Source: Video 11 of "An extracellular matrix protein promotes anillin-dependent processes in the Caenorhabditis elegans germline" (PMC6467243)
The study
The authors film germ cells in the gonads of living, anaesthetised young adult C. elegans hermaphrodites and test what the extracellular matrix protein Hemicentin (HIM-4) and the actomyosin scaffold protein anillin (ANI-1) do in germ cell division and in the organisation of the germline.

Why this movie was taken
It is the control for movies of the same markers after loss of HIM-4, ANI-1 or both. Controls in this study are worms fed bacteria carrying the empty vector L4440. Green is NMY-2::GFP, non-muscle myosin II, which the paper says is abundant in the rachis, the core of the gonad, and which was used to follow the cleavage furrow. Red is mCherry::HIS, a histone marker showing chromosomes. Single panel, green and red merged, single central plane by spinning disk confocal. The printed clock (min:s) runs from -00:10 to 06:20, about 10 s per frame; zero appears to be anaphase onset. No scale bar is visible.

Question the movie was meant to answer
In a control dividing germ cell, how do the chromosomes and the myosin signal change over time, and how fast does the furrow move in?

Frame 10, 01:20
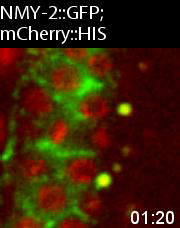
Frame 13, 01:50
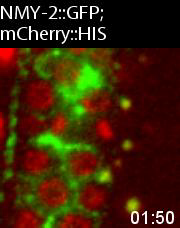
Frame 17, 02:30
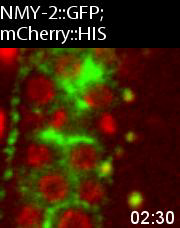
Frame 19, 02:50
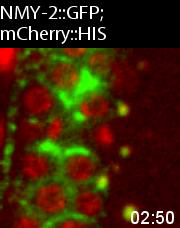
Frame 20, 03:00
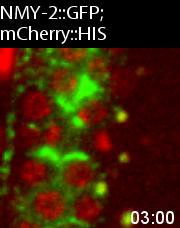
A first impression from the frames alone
The two sides of the ring start with very different widths: a broad band on one side and a compact spot on the other. At 01:20 the lower NMY-2 signal spans much of the gap between the chromosome sets, while the opposite signal is only a point. The line shortens and arches by 02:50, keeps roughly that length to 04:30, and becomes a wedge by 04:50 to 05:10. After the two sides join, the wedge's base keeps narrowing to 06:20 as the neck thickens. The lower side seems to gather a wide zone sideways as well as moving in, whereas the spot is compact from the start and advances further. The unequal closure may therefore come from unequal zone width rather than tethering alone. A tilted ring, or myosin in the neighbour's cortex, could also make one side look broad.

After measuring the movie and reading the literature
One ring side looks wider in the slice
In single optical slices through four dividing worm germ cells (one a control), myosin formed a wider band on one side of the division plane than on the other, but in only one of the four did the wide side clearly move in less, and why one side is wider could not be determined.

The cause of the unequal widths could not be settled: there is no z-stack, no membrane marker and no second control. The contact-geometry explanation I first favoured was tested and went against me.

When a worm germ cell divides, myosin gathers at its equator and the surface folds inward. The first reader saw a long myosin line on one side of this control cell and a compact spot on the other, and suggested that width explains unequal closure.

What is seen: the lower band is about 25-27 px wide from 150 to 320 s, and the upper spot 12-14 px. Before 150 s the band's left end cannot be separated from a neighbouring blob. A faint line lies on that border before anaphase. The spot is at first a small patch in a diffuse signal and turns bright across a jump in image plane between 01:40 and 01:50. Both signals saturate later.

The width difference appears in 4 of 4 cells: this control, him-4 (24-32 against 12-13 px to 06:20), the double (18-19 against 8-11 while the furrow is open) and, weakly, ani-1(RNAi) (22-25 against 14-19 after 01:40, when the sides were equal). One cell each, so nothing can be said about the frequency in controls.

The causal idea fails in 3 of 4. Here the broad side moves about 10 px from 120 to 280 s and the spot about 3, though the spot covers more overall, about 18 against 12 px, helped by the refocus and the late joining. In him-4 and the double the sides move almost equally; only ani-1(RNAi) has a lagging broad side. Gathering from the right flank is not seen before 280 s: centre and flank brighten together. Afterwards the flank fades, so late gathering is possible.

Why one side is wide: a neighbour met face-on fits 2 of 4, and the double is reversed. Lying next to the myosin-rich interior fits 3 of 4, but the control, early on, is the exception. Oblique sectioning remains open. I lean, weakly, to the second.

The paper shows this cell in Fig 5A, both sides arrowed, but plots only total closure, and the text read does not mention breadth. Figs 2, 4, 6 and S5 do not measure it either. In vulval precursor cells myosin rings are known to be broader apically. What is left as new is small: a similar difference in slices of four germ cells, without known polarity. Three-dimensional imaging of many control cells with a membrane marker would decide it.

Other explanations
1) Contact geometry (broad opposite a neighbour met face-on, compact at a cleft), ~0.2. This was my first choice and the test went against it. For: 2 of 4 (V11: nucleus at u 6-9 below the band, spot at the edge of the upper-right nucleus; V12: nucleus above the band, gonad edge below). Against: V14 is reversed, with the compact spot directly under a nucleus at u 2-9 and the broad band at a gap; V13's broad band sits between two nuclei.

2) Oblique section or tilted ring, ~0.2. For: skewed septum in V11 (spot u -3 to -5, early band centre +7 to +8) and an image-plane jump at 01:40-01:50. Against: the ~2-fold difference lasts >200 s after it. Not excluded without a z-stack.

3) Intrinsic polarised ring broader on the rachis side, ~0.15, overlapping the leading reading. For: VPC precedent. Against: V11's apical side cannot be assigned.

4) Unequal width causes unequal closure by lateral gathering, ~0.05. For: V13 only (peak displacement broad 4, narrow 20 px); late narrowing in V11 and V12 (V12 27 to 15 px). Against: V12 13 vs 12, V14 12 vs 14; V11 broad side faster at 120-280 s; V14 does not narrow (18 to 19 px) and V13 barely (25 to 21).

5) Saturation alone, <0.05: unequal width is also visible below saturation.

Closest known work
PMC4203819 (opened) is nearest: myosin rings in C. elegans vulval precursor cells are broader apically than basally in rounds 1-2, close towards the apical side, and this asymmetry of closure does not need ANI-1. Same: opposite sides of one ring differ in breadth in a tissue cell. Differs: many cells, 3D projections, known polarity. Left as new: the same kind of width difference in single slices of four germ cells, without an assigned polarity.

PMC9669650 (opened; review): germ cell furrows close towards the rachis; width not treated in passages read.
PMC6063732 (opened): ring myosin compresses cortex pole to pole in the zygote, the known gathering mechanism.
PMC12013513 (opened): anillin limits myosin in unilateral furrowing in the zygote; not side-to-side breadth in passages read.

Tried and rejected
Contact geometry, tested by nucleus position: 2 of 4 fit, V14 reversed. Width as cause of lesser advance: 1 of 4 fits. Gathering from the flanks before 280 s: rejected for the right flank in V11; the left flank cannot be separated from the blob. Automatic left-end detection before 150 s failed. In V14 the spot tracking after ~09:40 is unreliable because of a focus shift and bridge joining. No micrometre conversion. Searches found no paper measuring germ cell ring breadth on two sides.

